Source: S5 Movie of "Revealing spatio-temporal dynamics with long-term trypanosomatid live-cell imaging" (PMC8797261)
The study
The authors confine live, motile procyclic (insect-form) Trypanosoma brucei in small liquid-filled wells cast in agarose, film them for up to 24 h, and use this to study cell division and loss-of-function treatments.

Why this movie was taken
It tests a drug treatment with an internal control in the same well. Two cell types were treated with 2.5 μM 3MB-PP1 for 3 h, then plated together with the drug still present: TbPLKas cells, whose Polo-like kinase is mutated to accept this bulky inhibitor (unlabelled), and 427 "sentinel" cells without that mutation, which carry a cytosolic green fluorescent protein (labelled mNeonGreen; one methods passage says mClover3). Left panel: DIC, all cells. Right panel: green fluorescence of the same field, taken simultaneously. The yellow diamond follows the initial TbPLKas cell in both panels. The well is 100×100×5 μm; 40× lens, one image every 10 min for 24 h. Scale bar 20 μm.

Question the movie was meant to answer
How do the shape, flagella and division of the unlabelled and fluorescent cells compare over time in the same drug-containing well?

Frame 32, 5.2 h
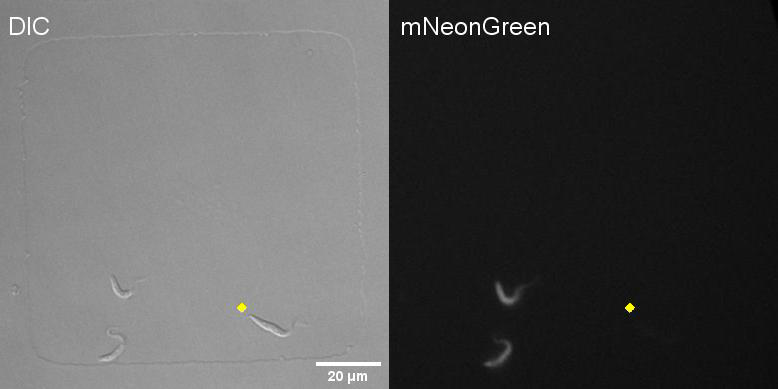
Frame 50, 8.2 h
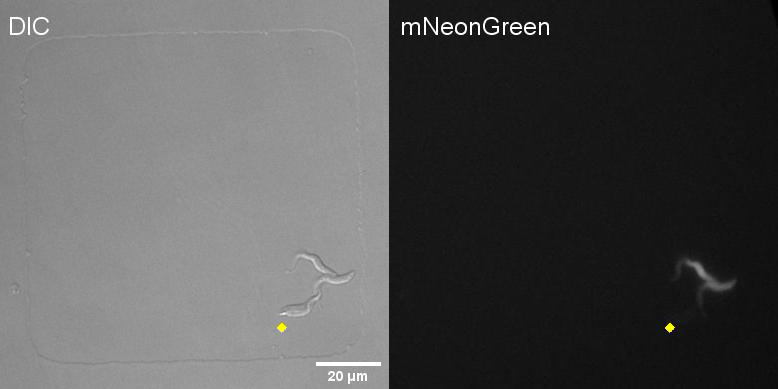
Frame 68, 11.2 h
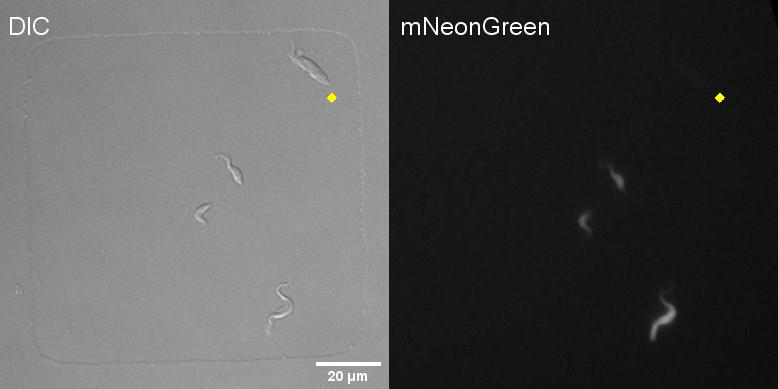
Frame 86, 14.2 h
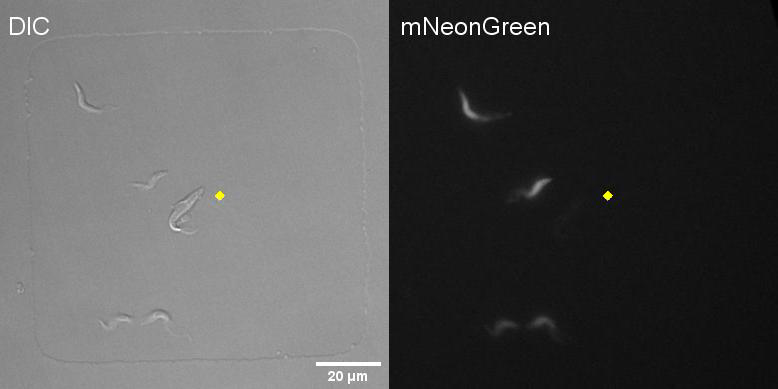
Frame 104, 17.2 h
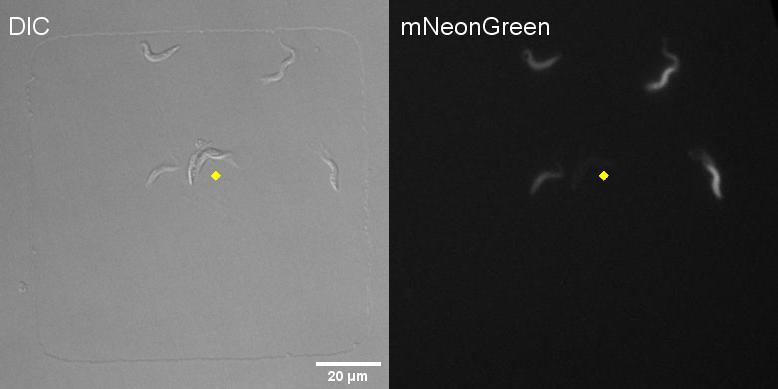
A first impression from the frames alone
Sister sentinels born equally bright diverge within one cycle, and their descendants keep the difference. Seen: the first two daughters have similar mNeonGreen after separating (2.7-6.8 h). By 9.5-10.8 h one is clearly brighter. After both divide there are two brighter and two dimmer cells, still distinguishable late in the movie. My earlier measurements put the birth difference at about 10% and the later one near twofold, with the dim line's total rising again in the following cycle. Known: binary division should halve a stable cytosolic protein without creating a lasting difference. Inference: one sister made little net reporter for a whole cycle, so expression state, copy number or turnover may differ between sisters and persist for a time. The two sisters divided within about 20 min of each other, so the brightness gap did not go with a clear timing difference in that round. An old- versus new-flagellum difference is possible but untested. Focus and cell thickness could contribute, but both lineages swim through the same shallow well for hours.

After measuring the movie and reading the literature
Sister parasites restart marker production hours apart
In one of one first-generation sister pairs in this well, two trypanosomes born almost equally green both stopped gaining green signal; one family began gaining at about 6.5 hours and the other only around 15-17 hours, although they grew alike and divided within 20 minutes of each other.

Tests that cannot be run come first. There is one first-generation sister pair, one colour, compressed 8-bit data, and no measure of copy number, mRNA, reporter half-life or flagellar age. The cause is therefore untested.

What is seen is solid. The sentinel mother gained no green signal before dividing at 2.5 h, and neither daughter gained any for the next four hours. Their ranked totals differed by about 10% at first and by little more than noise before 7 h, so they cannot be individually followed until then. One began to rise at 6.4-6.5 h under three segmentation settings, by about 40 units per hour. The other gained 0.9±1.7, reached similar size, and divided 20 min before its sister. Its daughters also stayed flat; their joint total started to climb at about 15-17 h, with a wide interval of 14-21 h. The families differed 2.8-fold at 15-20 h, and their cells kept rank in 36 of 36 usable frames from 70 to 120.

Only 1 of 3 sister pairs in the movie split this way. The bright line's pair stayed within about 12%; the dim line's pair differed 1.3-1.4-fold.

An optical artefact is unlikely: totals were conserved through division and the result survives different masks. My earlier control, a constant 'scale bar', was the burnt-in text label and proves nothing about photometry.

I favour sister-specific timing of net reporter production from a shared paused state. It amends the first reader, since the pause included mother and both sisters. Evidence also cuts against a pure delay. When the dim line resumed, it gained 9.2 per hour against 28.5, equal only relative to its signal; absolute rates met only in the last four hours on nine frames. A lasting rate difference, including copy-number change, remains a serious rival. Turnover balancing synthesis is not excluded.

In S8, the only other testable movie, both sisters rose, at 91±3 and 67±4 per hour, with the ratio going from 1.18 to 1.33. Later its four-cell total drifted down (-12.7±3.5 per hour), so spells without net gain also occur there, under stronger light and with an induced reporter. The flat spell is thus not unique; the sister difference is.

The paper counts divisions and does not discuss brightness, although Fig 4A shows unequal cells. Its old-flagellum-divides-first result would make the dim cell, which divided first, the likelier old-flagellum daughter, but that is a guess. Lineage memory, sister divergence and inherited reporter silencing are known in mammalian cells; my searches found no trypanosome example. This is a well-measured single case.

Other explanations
1. Heritable lower output, including transgene copy change (about 28%). For: threefold lower absolute rate at 15-20 h; rank kept in 36/36 frames. Against: dim gain was near zero for hours rather than one third, and mother and both sisters were flat first. Copy number untested.
2. Unequal turnover or bleaching (about 10%). For: synthesis balanced by loss also looks flat; bright sister fell 3.9±1.0 per h early; half-life unknown. Against: shared illumination (4% LED), and loss would have to differ between sisters.
3. Different recovery of general metabolism after drug/plating, or old/new-flagellum difference (about 8%). For: flatness begins at plating; paper Fig 3 shows old-flagellum daughters divide first (12 of 15), and here the DIM cell divided first. Against: matched size and cycle. Flagellum identity untested.
4. Optical/display artefact or lineage mix-up (about 4%). Against: three segmentation settings agree; totals conserved at division; ranks do not cross. Background rose 8 to 20 in frames 1-15, so the mother's slope is less secure. Autofluorescence (about 10 per cell early, 25-45 in the giant unlabelled cell late) cannot make the split but may add to the late dim rise.

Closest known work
Nearest opened: PMC4274012 (passages), stable reporters in clonal human cells. Same: lineages keep high or low signal; 1-2% of lineages silence a reporter that then dilutes through divisions. Differs: human cells; in the example described both daughters declined together. Left as new: one trypanosome sister pair starting net reporter gain about 9-10 h apart.
PMC6418128 (passages): mouse ES sisters start alike and diverge gene-specifically with multigenerational memory. Differs: organism, continuous not off/on.
PMC6771564 (passages): old/new-flagellum procyclic daughters differ in remodelling, equal G1; no reporter difference found in passages.
PMC6181392 (passages): procyclic GFP from rRNA/PARP promoters is homogeneous; a bloodstream clone became mixed responsive/unresponsive after three months.
PMC3659828 (passages): ribosomal-promoter transgenes fall at high density in bloodstream forms; not in procyclics.
PMC11796357: search abstract only, mono-allelic epigenetic transcription control.

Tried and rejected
Burnt-in object as brightness control: withdrawn, it is text. Following each sister from birth: rejected, gap near noise before frame 43. Equal rates after restart as proof of pure delay: withdrawn; holds only in the last 4 h. S8 as showing no divergence: withdrawn; it rose from 1.18 to 1.33. Volume as cause: not supported by crude size measures. Autofluorescence as cause of the split: too small. Automatic picking of the unlabelled cell and the summary table in a check failed and are not used.

